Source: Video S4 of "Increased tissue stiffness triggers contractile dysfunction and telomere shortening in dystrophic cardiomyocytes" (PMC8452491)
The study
The authors make heart muscle cells (hiPSC-CMs) from human induced pluripotent stem cells of Duchenne muscular dystrophy (DMD) and control lines. DMD cells carry mutations in the gene for dystrophin, which connects the cytoskeleton to the extracellular matrix. They study calcium handling, contraction and telomeres in these cells.

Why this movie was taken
It is the bright-field view of a DMD cell in a traction force microscopy set that also has a fluorescent-bead channel and a traction heatmap (separate videos), with a matching control set. Single cells sit on micropatterns giving a length:width ratio of about 7:1, on a hydrogel with embedded fluorescent beads whose displacement is used to calculate force. Gels of 10 kPa (like heart tissue before fibrosis) and 35 kPa (after fibrosis) were used; which one is shown here, and which DMD line, is not stated. One grey-scale panel, no fluorescent marker; no clock or scale bar is visible in the frames provided. Frame interval and scale are not given.

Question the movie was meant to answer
How does a single DMD cardiomyocyte on a patterned hydrogel move and change shape over time, if at all?

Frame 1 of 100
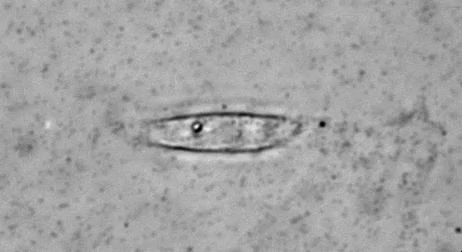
A single DMD heart muscle cell is held as a spindle by its adhesive micropattern, which confines its matrix attachments to a long strip and so favours myofibrils running end to end. In cardiomyocytes generally, each beat starts when an action potential lets calcium in and triggers more release from the sarcoplasmic reticulum; calcium frees actin for myosin, sarcomeres shorten, and the cell relaxes as calcium is pumped away. Force reaches the gel through integrin adhesions and, normally, the dystrophin complex, which also steadies the membrane against the strain. This cell lacks normal dystrophin, so the test is how well it still shortens and pulls on the gel.

The cell looks attached and intact: its long sides are continuous and bowed, without blebs, and both tips thin out toward the gel. One side is not evenly bowed but turns a shallow corner before the tip farther from the inclusion, so tension there may be uneven. The clearly outlined body is only about four times longer than wide, so it may not fill the 7:1 pattern, or its ends may be too thin to see; other single hiPSC-CMs on 7:1 patterns also take a range of shapes (PMC11208611). A round, refractile inclusion, probably a vacuole or lipid droplet, sits off-centre and can serve as an internal marker of movement. Striations are not resolved, and one frame cannot show whether the cell is resting or mid-beat.

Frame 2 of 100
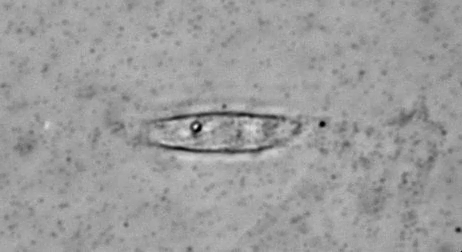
The cell is probably in the middle of a beat, with its contents still being pulled along its length. The granules behind the far tip (the one farther from the inclusion) draw slightly farther inward, the tip itself a little, and the cytoplasm in the middle moves the same way. The inclusion shifts toward its own tip by about 0.4% of the body length. The gel moves several times less, so this is motion inside the cell and not drift.

The distance from inclusion to far tip hardly shortens any more, while the near part, between the inclusion and its own tip, becomes shorter. Calcium is therefore probably high and cross-bridges are cycling, with the balance of pull moving from the far half toward the near half. The alternative is that the far half has begun to give and its recoil pushes the inclusion along. Both tips stay attached. Two frames cannot show where the beat began or how far the cell has shortened.

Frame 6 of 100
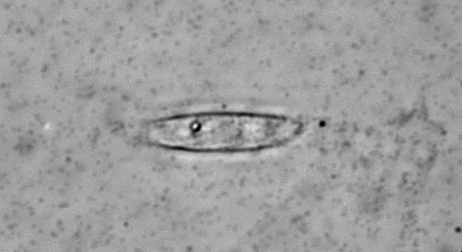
The cell relaxes from a beat. The far tip lengthens outward toward the dark particle by about 1% of the body length, mostly by frame 4, while the bulged side flattens, its corner softens and the middle of the cell becomes thinner. Calcium is probably being pumped away, so cross-bridges detach while titin and the recoiling gel restore length. The opposite motion of tip and width fits a cell of nearly constant volume and argues against a focus drift.

The two halves do not relax together. As the far tip releases, the inclusion moves nearly 1% of the body length the other way, toward its own tip, reaching its limit around frame 4, and then starts back. The far half is for a moment slightly longer than it will settle at, while the near half is still short. The near half's sarcomeres probably contract or release later and stretch the already relaxing far half; passive lag of the cytoplasm is less likely to stretch it, though recoil could add to the effect. The adhesions hold, with no migration or blebbing.

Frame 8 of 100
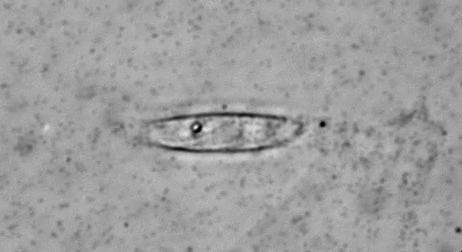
The cell finishes its relaxation, and the part near the inclusion is the last to settle. The far tip creeps out only slightly more and is almost at a steady length. The inclusion, however, moves back toward the middle by about 0.4% of the body length, clearly more than the small shift of the whole field, and the mid-cell granules move with it.

The near half is therefore still lengthening after the far half has nearly stopped. Residual calcium or slowly detaching cross-bridges there would explain this, as would slow elastic return of the cytoplasm. The bowed sides now change little, and tension on the adhesions is probably close to its resting level.

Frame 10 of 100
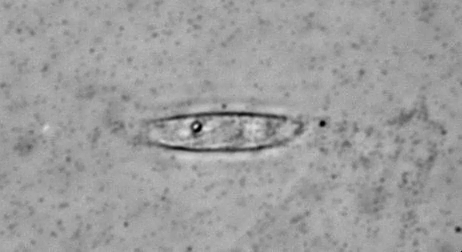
The cell reaches rest. The inclusion makes the last small part of its return toward the middle by frame 9, and the far tip, the granules and both long sides then move only with the marks on the surrounding gel. The gap from the far tip to the outside particle no longer changes.

After a relaxation that slowed to a stop, this is most simply the pause between beats, probably with low calcium and few cycling cross-bridges while titin and the adhesions carry only resting tension. A small constant tone would look equally still here, so the length is a resting length only in the sense that nothing is changing it.

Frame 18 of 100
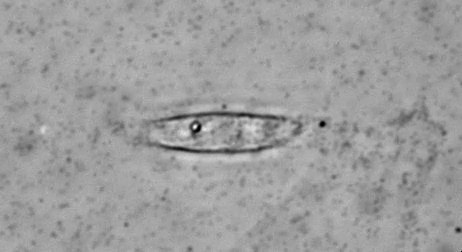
The cell fires a full twitch after resting through frame 15. The far tip draws inward by about 1.4% of the body length over frames 16 and 17, and the outside particle and the gel around it are pulled the same way by roughly an eighth as much. The cell is therefore really loading its gel. The granules in the far half move in and crowd together, the middle of the cell thickens by about 4%, and the side that bends in toward the far tip bulges into a corner. Calcium release has probably switched on the sarcomeres, and a cell of nearly constant volume thickens as they shorten it.

By frame 18 the far tip has already returned about a third of the way. The other tip is drawn in by much less, so the shortening is strongly asymmetric. The inclusion barely moves while the far half shortens, then shifts toward its own tip just as the far tip releases, as in the earlier relaxation. The near half probably acts later than the far half. Uneven myofibrils or adhesions could cause this, and it cannot be assigned to dystrophin loss without the control.

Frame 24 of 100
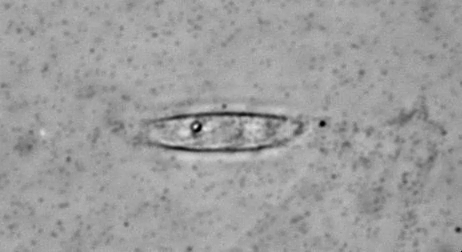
The cell completes its relaxation, so the shortening was a reversible twitch and not lasting retraction or loss of grip. The far tip eases back toward the outside particle, mostly by frame 20, and then creeps the last part. The granules in the far half spread out again, the bulged side flattens, and the particle recovers the little it had been pulled, showing the gel springing back.

The inclusion follows a different course. It continues toward its own tip until frame 19, when the far tip is already two thirds recovered, and then returns to the middle over about five frames. At frames 19 to 22 the far half is slightly longer than at rest while the near half is still short. This suggests that the near half contracts or releases later and briefly stretches the far half, though elastic recoil could contribute.

Underneath, calcium is probably being pumped back into the sarcoplasmic reticulum and out of the cell, letting cross-bridges detach while titin and the gel re-lengthen it. The tip's return implies that its attachments survived the pull. Slow relaxation due to DMD cannot be judged without timing and the control.

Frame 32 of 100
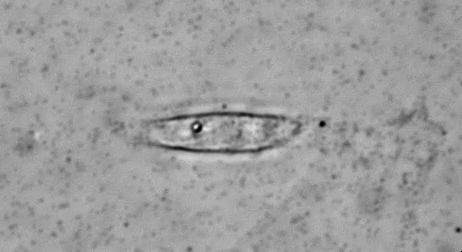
The cell rests through most of this interval and then fires another twitch at the end, so it is beating repeatedly. Until frame 30 its length, outline and granules barely change, which fits diastole with calcium low. At frame 31 the far tip starts inward and by frame 32 it has shortened as much as in the previous twitch. The outside particle is again pulled slightly toward the cell. The side that bends in toward that tip bulges and kinks, and the granules in the far half move in and crowd together. Calcium release has probably switched the sarcomeres on again, thickening the cell as they shorten it.

The fast onset after a long rest repeats the previous one, and again the far half moves most. The inclusion has hardly moved yet. That matches the same moment of the previous twitch, when it shifted only once the far tip began to release, so it does not argue against a late near half. The two onsets lie about 15 frames apart; one interval cannot show whether the rhythm is regular. The adhesions appear to hold.

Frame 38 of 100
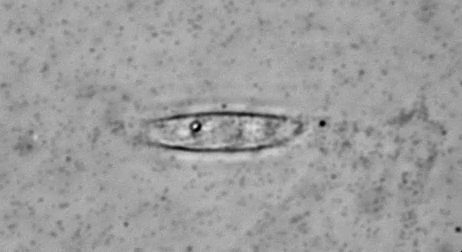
The cell relaxes from its second full twitch, so the cycle of fast shortening and slower return has repeated. The far tip is still drawn in at frame 33, then eases back over roughly three frames and almost levels off. The kinked side smooths into an even bow, the cell thins, and the granules in the far half spread outward.

Lengthening takes several frames, against one or two for the onset. Cardiomyocytes generally show this asymmetry: calcium is released in a burst but removed by slower pumping, while cross-bridges detach and titin and the gel restore length. It is not by itself evidence of a DMD defect.

The inclusion again moves toward its own tip as the far tip releases, by about half as much as the tip had moved, reaching its limit at frames 34 and 35. By frame 38 it has come back less than halfway. The far half is meanwhile stretched slightly past its resting length, so the near half is probably still holding tension while the far half has let go. The repeat makes chance or jitter an unlikely explanation. The tip's recovery suggests its adhesions survived another pull.

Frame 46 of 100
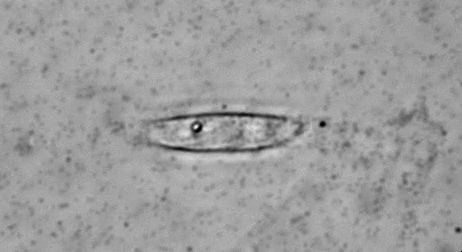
The cell settles fully into diastole, with the near half the last to relax and no new beat by frame 46. The far tip creeps outward by a small remaining amount and is steady from about frame 42, and both long sides keep an even bow. Over the same frames the inclusion returns to the middle, covering the second half of its earlier shift by about frame 41, well beyond the slight movement of the whole field.

The relaxation therefore has a fast part, mostly at the far tip, and a slow part near the inclusion lasting several frames longer. Slower calcium removal or cross-bridge detachment in the near half would give this, and slow viscoelastic settling of the cytoplasm could add to it. Once it is over, calcium is probably low and few cross-bridges are cycling, leaving titin and the adhesions with resting tension.

If the 15-frame spacing repeats, the next twitch is due at about frame 46 or 47. This quiet stretch is compatible with that rhythm but does not test it.

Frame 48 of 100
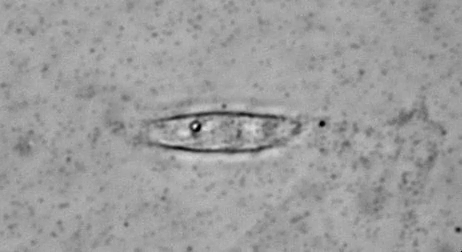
The cell begins another twitch right when the earlier spacing predicted, so it is probably beating with a steady rhythm. Between frames 46 and 47 the far tip draws inward almost its full distance, and it moves only slightly more by frame 48. The outside particle and nearby gel are pulled a little the same way. The granules in the far half move in and crowd together, the middle of the cell thickens, and the side that bends toward that tip kinks again. A new burst of calcium has probably switched on the sarcomeres.

This onset comes about 15 frames after the last, like the interval before it. Two intervals suggest regular pacing but cannot rule out mild irregularity.

The inclusion stays put at frame 47 and shifts toward its own tip at frame 48, one frame after the far half has shortened. The same order appeared in both earlier twitches. It fits a near half that shortens later than the far half, or is slower to build force. The far tip has not clearly begun to relax.

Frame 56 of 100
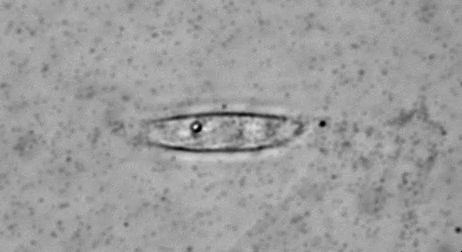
The cell relaxes from this twitch and is back near its resting length, so the cycle has again run the same way. The far tip is already about halfway back at frame 49. Most of its return toward the outside particle is over by frame 50 or 51, with only slow creep afterward. The far granules spread out, the kinked side smooths and the cell thins. Calcium is probably being pumped away, so cross-bridges detach while titin and the recoiling gel re-lengthen the cell.

The inclusion runs about two frames behind. It goes on toward its own tip until frames 49 and 50, when the far half is stretched slightly beyond its resting length, and then takes about six frames to come back. Cytoplasm that only lagged passively would not be expected to overstretch the far half. Late, slowly released contraction of the near half therefore looks the better explanation, with viscoelastic settling as a possible addition.

The tip's recovery gives no sign of lost grip or migration. At the same spacing, another twitch would fall at about frame 62.

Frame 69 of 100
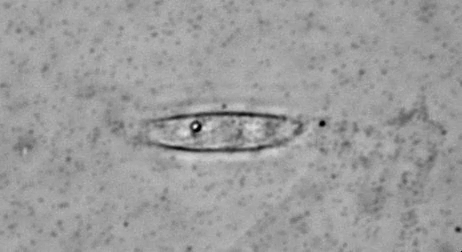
The cell completes another twitch and returns close to rest, which strengthens the case for regular beating. It stays in diastole through frame 61. At frame 62 the far tip draws inward, reaching its limit at frame 63, and the outside particle is pulled slightly with it. The far granules crowd together, the cell thickens, and the side bending toward that tip kinks. Calcium has probably been released again, switching on the sarcomeres. The onset falls where the 15-frame spacing predicts, so there is no sign of an early beat.

The far tip is nearly two thirds back by frame 65, and the kink and granules settle with it, as expected when calcium is pumped away and titin and the gel re-lengthen the cell.

The inclusion reaches its limit toward its own tip at frame 65, about two frames after the far tip, and has come most of the way back by frame 69. The order and size match the previous twitches, so this is a regular part of the beat. It again fits a near half that acts and releases later than the far half. The recovered resting length gives no sign of lost grip or migration.

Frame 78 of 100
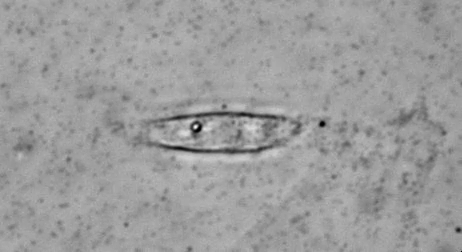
The cell rests through frame 76 and then fires another twitch, so the regular beating continues. During the rest the last small relaxation finishes by about frame 71; after that the far tip, the granules and both long sides move only with a very slight shift of the gel marks, as expected in diastole with calcium low. At frame 77 the far tip is already nearly halfway in, and by frame 78 it has shortened fully, pulling the outside particle slightly with it. The far granules crowd together, the side bending toward that tip kinks, and the middle of the body thickens by about 4%. This fits calcium-activated sarcomeres shortening a cell of nearly constant volume.

This onset comes about 15 frames after the last, close to every earlier interval. The inclusion has hardly moved from its resting place, as at the same moment of the earlier twitches; its shift toward its own tip has come after the far half shortens. Shortening already equals that of earlier twitches, so this is probably near the peak, but relaxation has not begun.

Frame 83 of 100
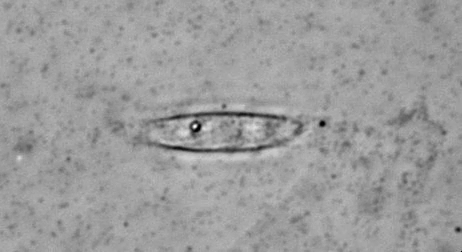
The cell relaxes from this twitch, repeating the fast shortening and slower return. It stays drawn in through about frame 79, with the far side still kinked. From frame 80 the far tip eases back toward the outside particle, the kink smooths into an even bow and the far granules spread outward. About three quarters of the tip's return is over by frame 81, and the rest is slow creep. Calcium is probably being pumped away, letting cross-bridges detach while titin and the recoiling gel restore length.

The inclusion moves toward its own tip as the far tip releases, reaches its limit at frame 80 and has come back by over a third by frame 83. It has done this in every twitch so far, with nearly the same size and delay. At frames 80 to 83 the far half is slightly longer than at rest while the near half remains short. The two halves are therefore out of step within a beat, and the near half probably contracts or releases later. The tip's recovery again gives no sign of lost grip or migration.

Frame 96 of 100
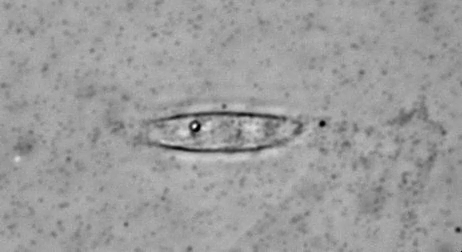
The cell rests, then fires another twitch and is already about two thirds relaxed at its far tip, so regular beating has continued with no sign of failing. It lengthens by a last small amount up to about frame 87 and then holds, as expected in diastole with calcium low. At frame 93 the far tip has drawn fully inward and the outside particle is pulled slightly with it. The side bending toward the tip kinks and the far granules crowd together, so calcium has probably switched the sarcomeres on again. The onset comes about 15 frames after the last, matching the earlier spacing.

By frame 96 the far tip has returned about 70% of its way and the kink has largely smoothed. Calcium removal and cross-bridge detachment are probably well under way in the far half.

The inclusion creeps to its resting place during the pause, stays there while the far half shortens, and then shifts toward its own tip, farthest at frame 95. At frame 96 it has scarcely begun to return, so the near half still holds its shortening. The cell keeps its position and outline, with no sign of lost adhesion.

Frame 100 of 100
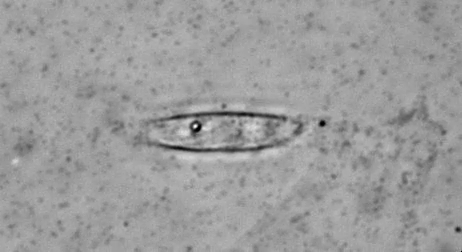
The cell continues to relax and is close to its resting length at the end, with the near half doing most of the moving. The far tip creeps outward only a little more and has about a fifth of its shortening left. The inclusion returns toward the middle by about 0.5% of the body length, nearly two thirds of its shift. Calcium is probably falling toward its resting level, with the near half again the last to release.

Over the whole movie the cell beats in place every 15 to 15.5 frames, a very steady rhythm. Its far half shortens within one or two frames and is half recovered about two frames later. The recording opens near the peak of a beat already under way, where this spacing places one, and six more follow. In every beat the inclusion moves toward its own tip about two frames after the far tip's pull and takes several frames to return, so the two halves contract or release out of step.

The cell returns to the same length and place each time, without migration, blebbing or visible loss of grip, so it contracts repeatedly despite its dystrophin mutation. Its shortening is small, under 2% of the body length. Whether that reflects weak force or slowed relaxation needs the bead displacements, frame timing and control.

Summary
A single DMD cardiomyocyte, attached to a gel along a narrow adhesive pattern, beats in place. Each twitch probably follows a burst of calcium that lets myosin pull on actin. Sarcomeres then shorten against the adhesions, and the cell relaxes as calcium is pumped away and titin and the stretched gel restore its length; none of these molecular steps is visible here. The recording opens near the peak of a beat: the far tip is already drawn in at frames 1 and 2 and relaxes to rest by about frame 9. Six more twitches follow, starting near frames 16, 31, 47, 62, 77 and 93. Each time the far tip draws inward within one or two frames, by about 1.4% of the body length. The middle thickens by about 4%, one side kinks, the far granules crowd together, and a particle on the gel outside the tip is pulled slightly toward the cell. The far half then re-lengthens quickly, while the half with the inclusion moves later and settles more slowly. Resting shape is nearly the same at frames 10, 45, 60, 75 and 91.

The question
The cell does not migrate or remodel its outline; it makes small, repeated, reversible twitches every 15 to 15.5 frames, with no missed or early beat. The movie answers this clearly for this one cell. Peak shortening shows at frames 2, 17, 32, 48, 63, 78 and 93. The far tip moves roughly seven times more than the near tip. The companion bead video of this DMD cell shows the gel pulled in more under the far half than under the near half. Its traction map is likewise uneven, strongest from the middle toward the far end, whereas the control map has two similar patches near its ends. Traction also falls to half in about 3 to 4 frames in the DMD map and 1.5 to 2 in the control. This is one cell of each kind, and the comparison assumes equal frame intervals. The maps carry no readable scale, and gel stiffness is not stated, so absolute force, beat rate and a DMD defect cannot be judged from these videos.

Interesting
First, the two halves are out of step. In every beat the inclusion stays almost still while the far half shortens, moves toward its own tip by over half the far tip's distance as that tip releases, and takes several frames to return. The far half is then briefly longer than at rest. The beads agree: those under the far tip peak first and recover fast, while those under the middle peak one to two frames later and recover slowly. The near half probably contracts or releases later and stretches the far half. I am confident of the sequence and moderately so of this cause; recoil or viscoelastic lag could contribute. In other hiPSC-CMs, sarcomeres compete in a tug-of-war and overextend, more so on stiff gels, but largely at random from beat to beat (PMC13574337). Here the pattern repeats every time, which suggests a fixed difference along the cell. Labelled sarcomeres with calcium imaging would tell late activation from weak or slow myofibrils.

Second, the far half moves much more than the near half. Myofibrils or adhesions may be unevenly distributed, or one end anchored more firmly. The asymmetry is certain in this cell, its cause and any link to dystrophin are not. Bead displacement at each end in many DMD and control cells would test it. Microtubules add viscous resistance in heart muscle and are altered in dystrophin-deficient mice (PMC4633818), so disrupting them would test whether they slow the near half.

Third, the same side kinks at the same place in every twitch, perhaps where a myofibril bundle ends or the edge lacks adhesion. The recurrence is certain, the cause a guess. Live actin and vinculin imaging could locate it.

